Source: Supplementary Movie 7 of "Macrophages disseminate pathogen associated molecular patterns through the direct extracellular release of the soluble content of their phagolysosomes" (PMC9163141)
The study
The authors feed reporter particles to primary mouse macrophages and use live imaging to follow the acidity, digestion and soluble content of single phagolysosomes, the mature compartments that hold swallowed particles.

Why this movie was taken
It looks at individual phagolysosomes together with the cells' lysosomes. Bone marrow-derived macrophages have taken up 3.0 µm beads. Four panels show the same field: brightfield (top left); AF647SE, a stable reference dye fixed to the beads (magenta, top right); DQ Green BSA, a quenched protein on the beads that fluoresces when proteases cut it, giving soluble products (green, bottom left); and Lysotracker Red, a dye that collects in acidic compartments, added 2 h after the beads (shown yellow, bottom right). White arrows mark one bead. The printed clock runs from 00:00 to 00:28, probably hours:minutes (units not printed). Scale bar 10 µm.

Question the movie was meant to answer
How do the green and yellow signals at the marked bead behave over time, and how do they relate to the acidic compartments around it?

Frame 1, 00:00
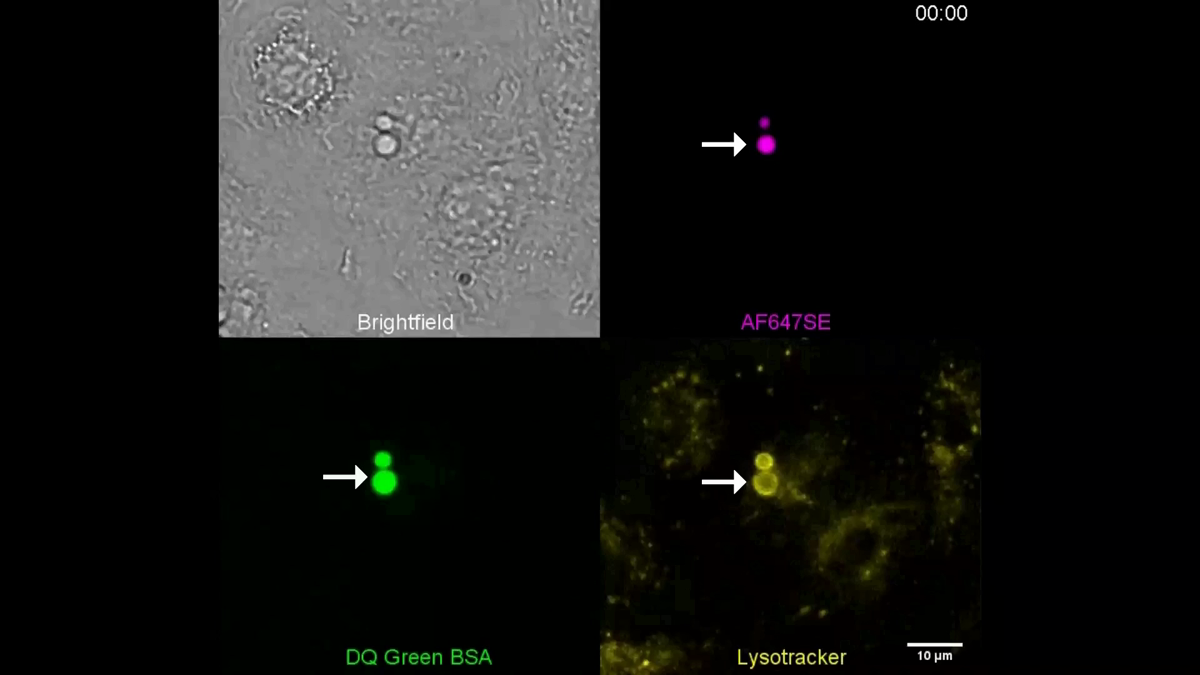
These macrophages have enclosed beads in phagosomes, which normally mature by fusing with endosomes and lysosomes. The V-ATPase pumps protons into the lumen, and the delivered cathepsins work best at that low pH. Membrane also leaves again by fission, and tubules or vesicles can carry soluble contents to other lysosomes. The three probes separate these events: AF647SE stays on the bead, DQ Green BSA lights up when proteases cut it into fragments that can become soluble and leave, and Lysotracker accumulates wherever a sealed compartment stays acidic. The movie can therefore test whether a phagolysosome holds its acid and digestion products, shares them or loses them.

At the start, the marked compartment is already a mature phagolysosome. Its DQ Green signal is strong, so proteolysis is well under way, and Lysotracker outlines the bead, as expected if acidic fluid fills the thin space between bead and membrane. A smaller neighbouring bead looks the same. The surrounding macrophages carry small Lysotracker-positive puncta, probably lysosomes and late endosomes, and in one cell they surround a dark area that is probably the nucleus. Acidic material also lies close beside the marked bead, but one frame cannot show whether it is connected. Almost no DQ Green is visible away from the beads, so any exported product is below detection at this display setting.

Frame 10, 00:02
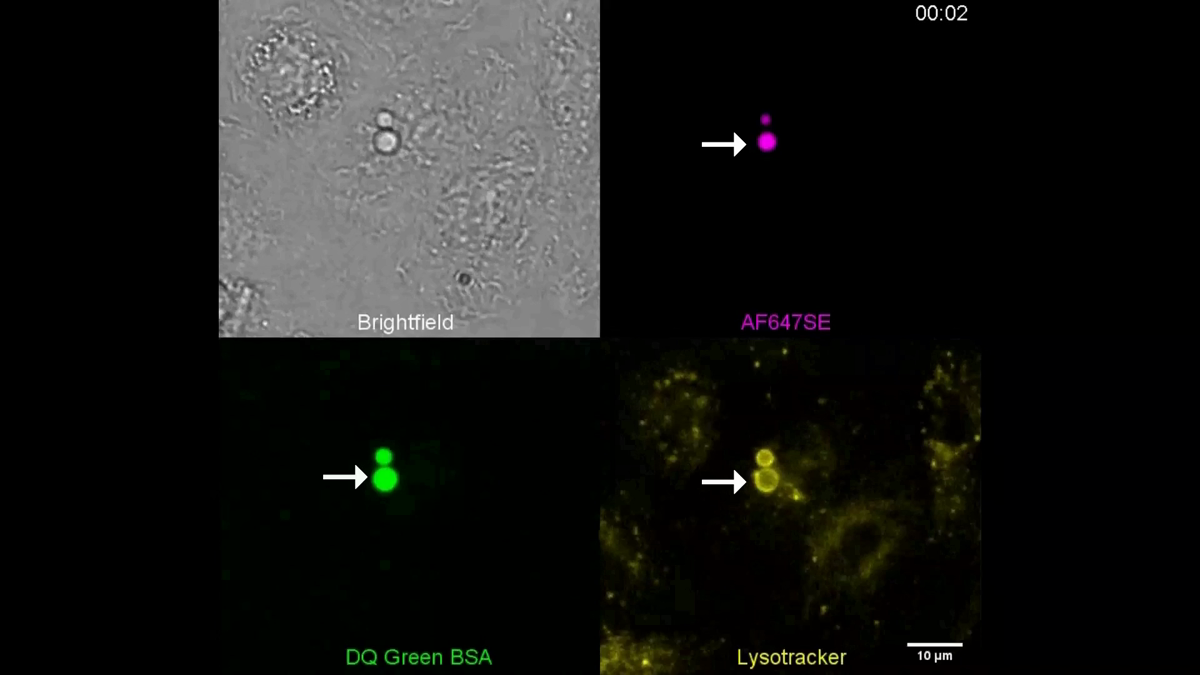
The marked phagolysosome stays sealed and acidic while the lysosomes beside it rearrange. Lysotracker still outlines both beads, so V-ATPase pumping is keeping pace with any proton leak. DQ Green stays strong on both, with none detectable away from them. That signal reports accumulated cleavage and appears saturated, so a steady level cannot show whether digestion is continuing or product is slowly leaving.

The diffuse acidic material next to the marked bead has become a compact, brighter spot, with fainter signal reaching back toward the bead. Lysosomes probably clustered or fused there, perhaps carried along microtubules; a tubule drawn from the phagolysosome is also possible, as is a lysosome moving into focus. The spot carries no visible DQ Green, so there is no evidence yet that it received digestion products. Lysosomes in the other macrophages have also changed position, so such traffic is not special to the bead.

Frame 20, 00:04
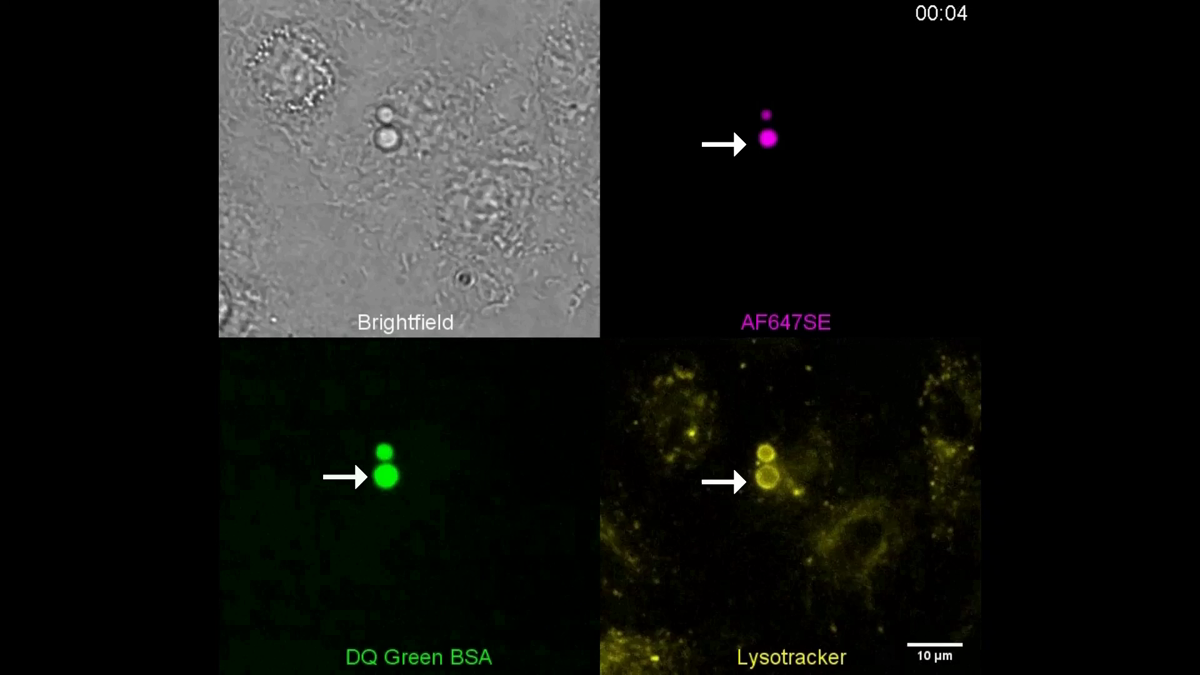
The marked phagolysosome keeps its acid and its digestion products through this interval. Lysotracker still rims both beads, so neither membrane has lost its seal long enough to empty the lumen of protons, and DQ Green remains strong on both. Because that signal appears saturated, a small loss of product could still go unseen.

The acidic spot beside the marked bead has persisted, now more compact, while the fainter material between them has thinned. Its persistence makes a lysosome briefly crossing the focal plane less likely and fits a lysosome or small cluster held near the phagolysosome. The thinning could mean that a link has retracted or separated, or that scattered lysosomes have gathered, but no fission is resolved. The spot still has no detectable DQ Green, so it gives no evidence of content exchange.

In a nearby macrophage without a visible bead, a similarly bright acidic spot has appeared among the lysosomes, so such spots probably also arise from ordinary lysosome clustering or fusion.

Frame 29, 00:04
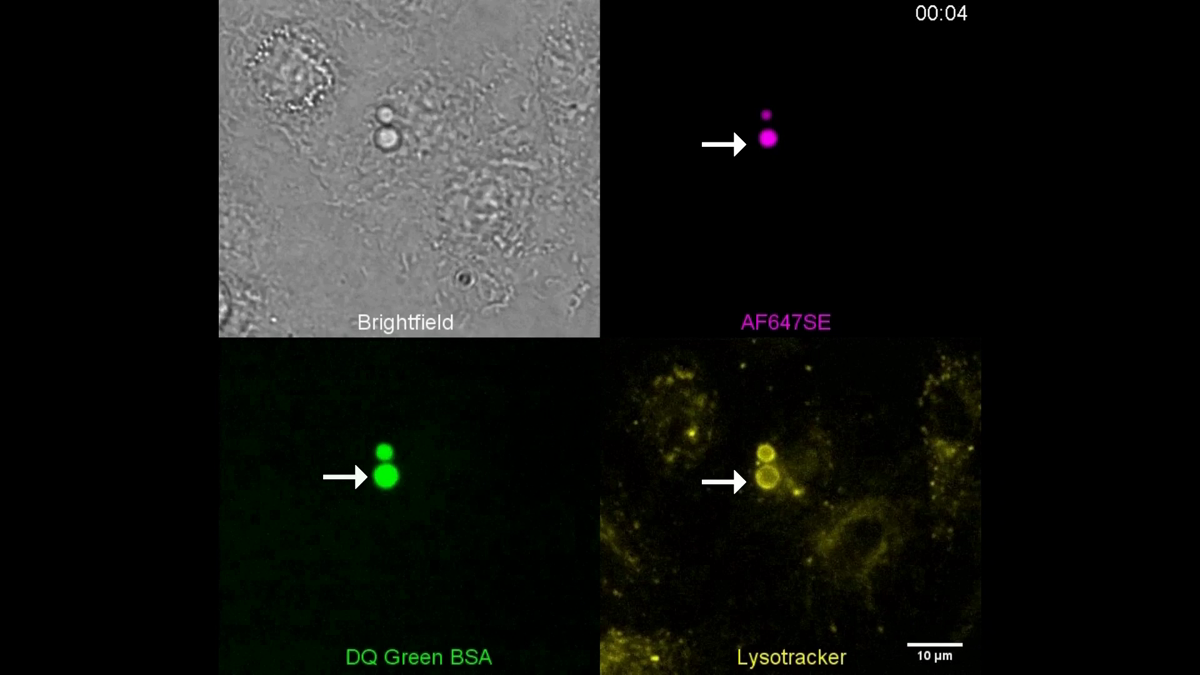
The phagolysosome shows no new behaviour here, because the clock still reads 00:04 and the images match, so this is almost certainly the same recorded time point held on screen. The unchanged Lysotracker rims, DQ Green signal and neighbouring acidic spot therefore cannot count as further evidence that the compartment is stable or that the spot is tethered to it. Faint acidic signal still lies between the marked bead and the spot, so whether they are linked or only close together remains open until the next time point.

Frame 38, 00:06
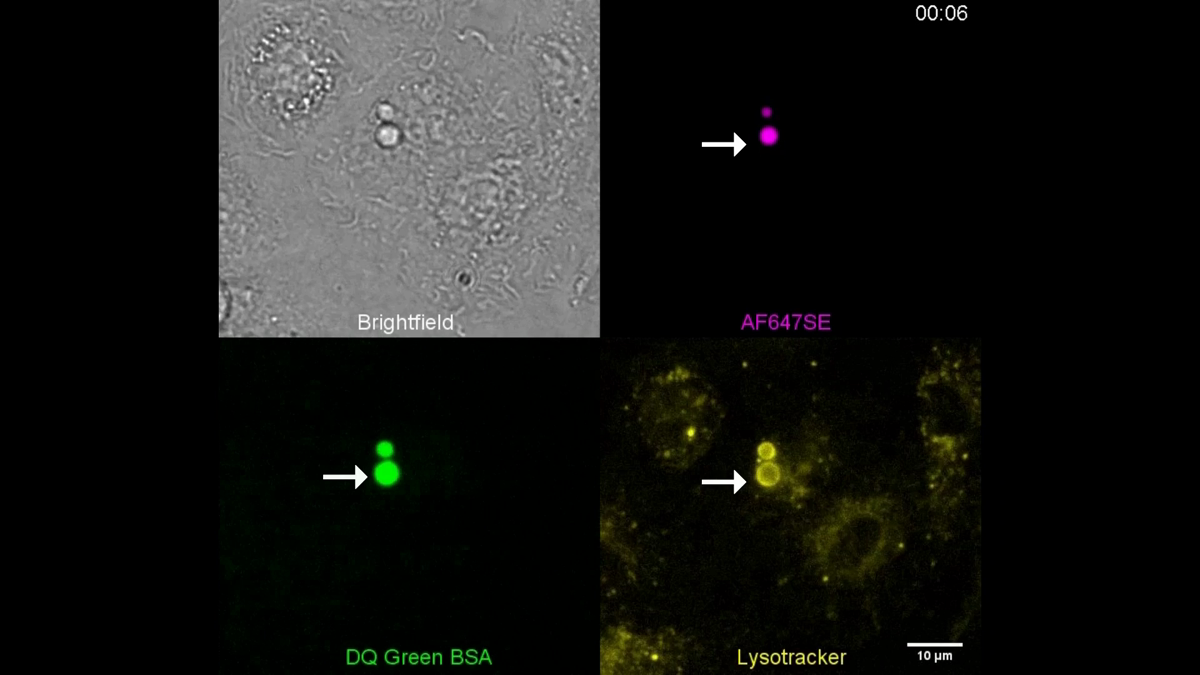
The lysosomes beside the marked phagolysosome have regrouped again. The compact acidic spot is gone, replaced by a looser patch of small Lysotracker-positive puncta and haze reaching up to the bead's rim. This weakens the earlier idea of one lysosome held in place and fits better with a changing cluster whose members gather and scatter, probably along microtubules. The beads themselves are as sharply focused as before, but a structure as small as the spot could still have moved out of the optical plane; the bright spot in the nearby macrophage has persisted. The patch's contact with the rim would allow brief fusion, but no connection or content transfer is resolved.

Both phagolysosomes keep bright acidic rims and strong DQ Green, so neither has visibly leaked its contents. The host cell beside the beads carries no more DQ Green than empty parts of the field, so no exported product is detectable.

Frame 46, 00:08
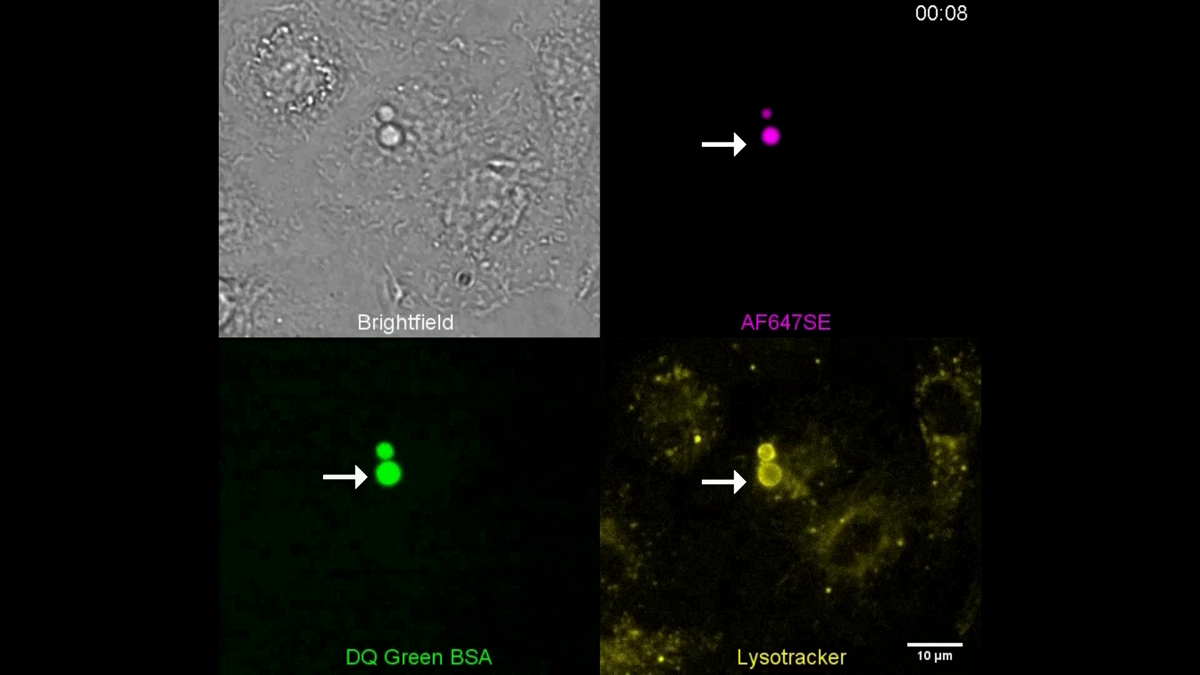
The marked phagolysosome remains acidic and loaded with digestion products while the lysosomes beside it draw closer together. The loose patch seen at 00:06 has become a denser wedge of Lysotracker-positive material that broadens from the bead's rim into the host cell. Lysosomes are probably packing against the phagolysosome, where they could dock and fuse; a short tubule or bulge from its own membrane would look similar at this resolution. This supports a cluster that reshapes within minutes yet stays beside the compartment.

The wedge carries no distinct DQ Green signal, so any contact has not yet passed on a detectable amount of product. A faint DQ Green rise is no stronger over the host cell than far from it, so it is background rather than export. Both beads still have bright Lysotracker rims, and the marked one is about as bright as two minutes ago, so its acid content has not visibly changed.

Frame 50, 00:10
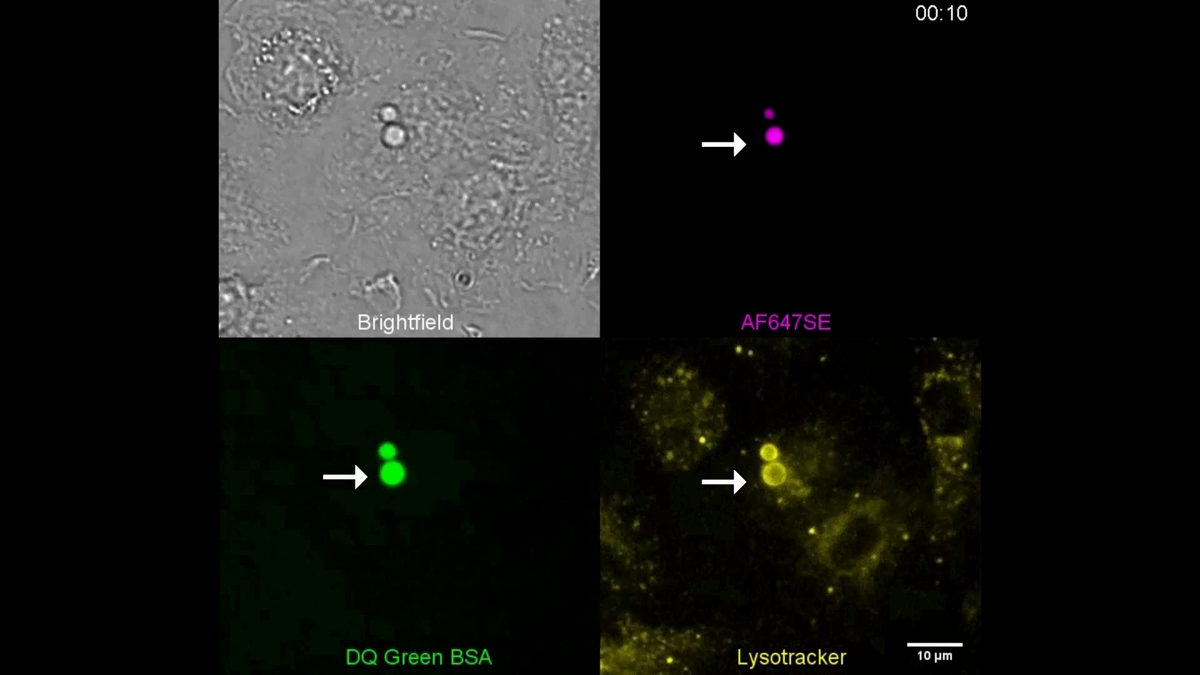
The lysosomes beside the marked phagolysosome are rearranging again. The dense wedge at 00:08 has opened into a looser, loop-like patch of about the same overall Lysotracker brightness, with a few separate puncta around it, and part of it still touches the bead's rim. This repeated gathering and loosening suits lysosomes that visit and leave better than a lasting tubule from the phagolysosome, but the images cannot rule out brief contacts or a short tubule that has changed shape.

The phagolysosome itself still holds acid, with a full, bright Lysotracker rim. DQ Green stays strong on both beads, and no puncta carrying it appear among the loosened lysosomes, so no export is detectable.

Near the acidic ring around the probable nucleus of a neighbouring macrophage, a previously faint spot has brightened. Lysosomes may have fused or clustered there, or one may have come into focus; without DQ Green, it cannot be traced to the bead.

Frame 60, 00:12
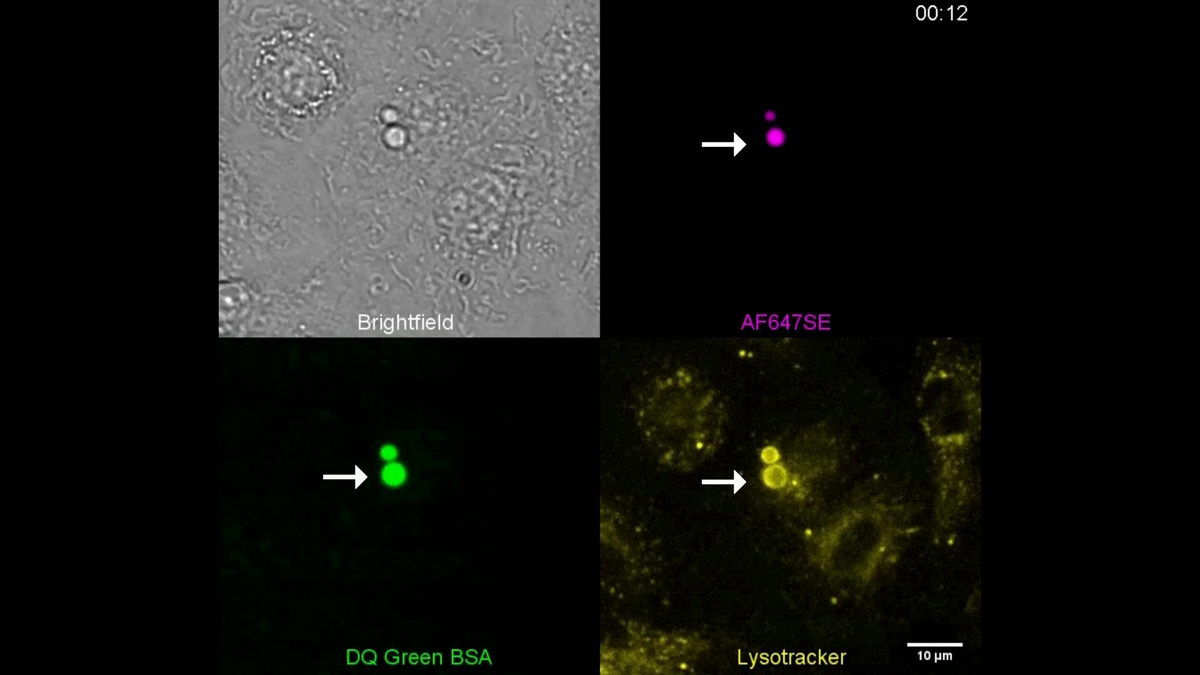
The lysosomes beside the marked phagolysosome are regrouping again. A bright, distinct Lysotracker-positive punctum now sits just off the bead's rim, within the loose patch that remained at 00:10. It could be a lysosome arriving, two fusing, or a vesicle that has budded from the phagolysosome; the two-minute gap hides its origin. It carries no distinct DQ Green signal, so nothing marks it as a carrier of digestion products.

The phagolysosome remains acidic: Lysotracker encircles the whole bead, and the rim is the brightest it has been. It has gained about a quarter since 00:00 once the surrounding haze is subtracted, but Lysotracker in the other macrophages has risen by at least as much, so continued dye loading explains the gain without a falling pH. DQ Green stays strong on both beads, and the host cell beside them shows none above background, so neither compartment is visibly leaking.

The spot near the probable nucleus of the neighbouring macrophage has persisted, so it was not a momentary crossing of the focal plane.

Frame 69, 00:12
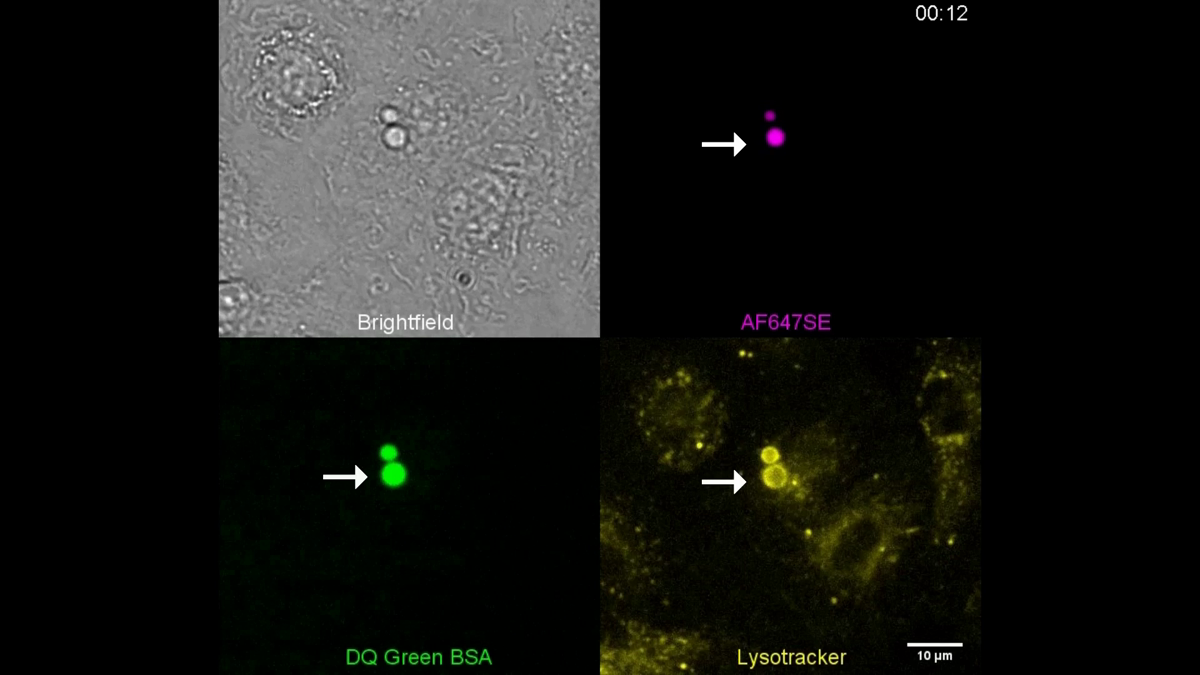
The phagolysosome shows no new behaviour here: the clock still reads 00:12, and the cells, beads and Lysotracker-positive puncta match, so this is almost certainly the same recorded time point held on screen. The acidic rim and the punctum beside it therefore add nothing about how long the compartment holds its acid, or whether that punctum is docked, arriving or budding.

The host cell again shows no DQ Green above background. A small real leak could still lie below this limit, so export would need a signal that clearly rises in the cell or appears in distinct lysosomes.

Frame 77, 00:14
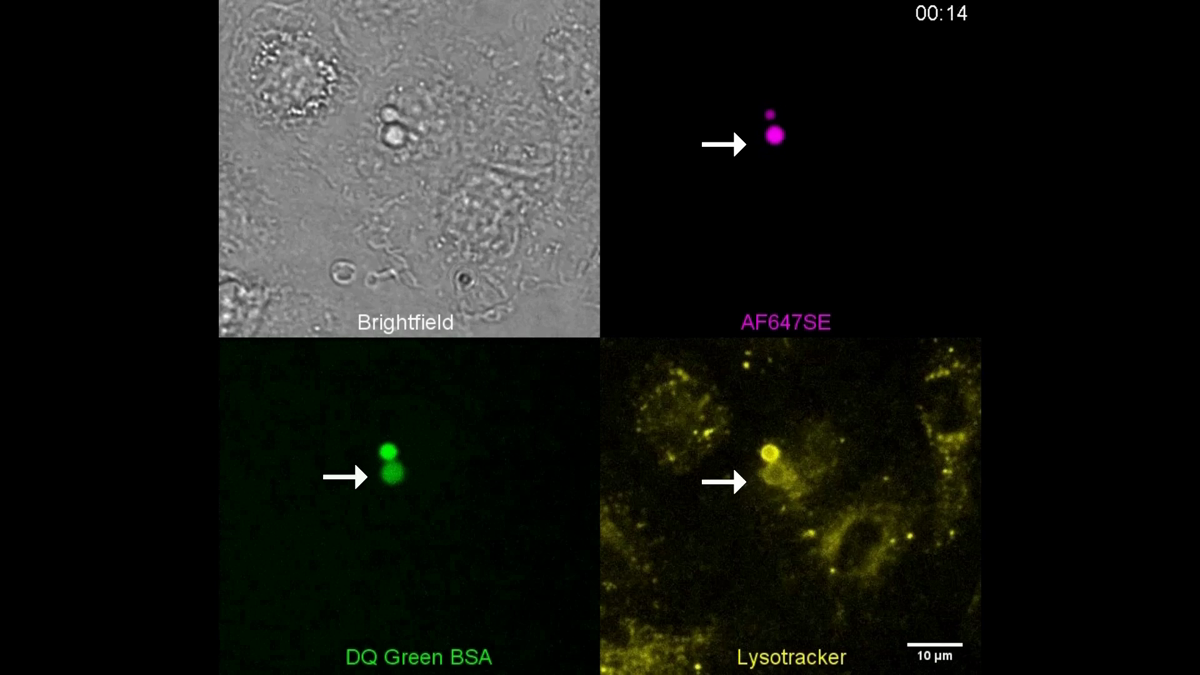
The marked phagolysosome has abruptly lost acid and digestion products together. Within one two-minute step its DQ Green signal falls by at least a third, probably more because it was saturated, and its Lysotracker rim falls by about half above the surrounding haze. AF647SE stays bright and sharp and the smaller bead keeps both signals, so focus or bleaching is an unlikely cause, and the bead has not been expelled or digested. DQ Green's BODIPY dye is largely insensitive to pH, so the fall implies departing cleaved fragments rather than a response to lost acid; the remaining signal is probably still bead-bound.

Such sudden, joint loss suggests an opening in the membrane. Transient fusion with the plasma membrane is a strong candidate: in Supplementary Movie 4 of the same study, a membrane-impermeable substrate entered one phagolysosome for only a few minutes, so these compartments can open briefly to the outside. Rupture into the cytosol cannot be excluded, because so little fluid would be diluted beyond detection.

The bright punctum beside the rim is no longer seen, and acidic material now forms a broad tongue that merges with the bead. It has gained no DQ Green, so there is no sign that lysosomes received the product.

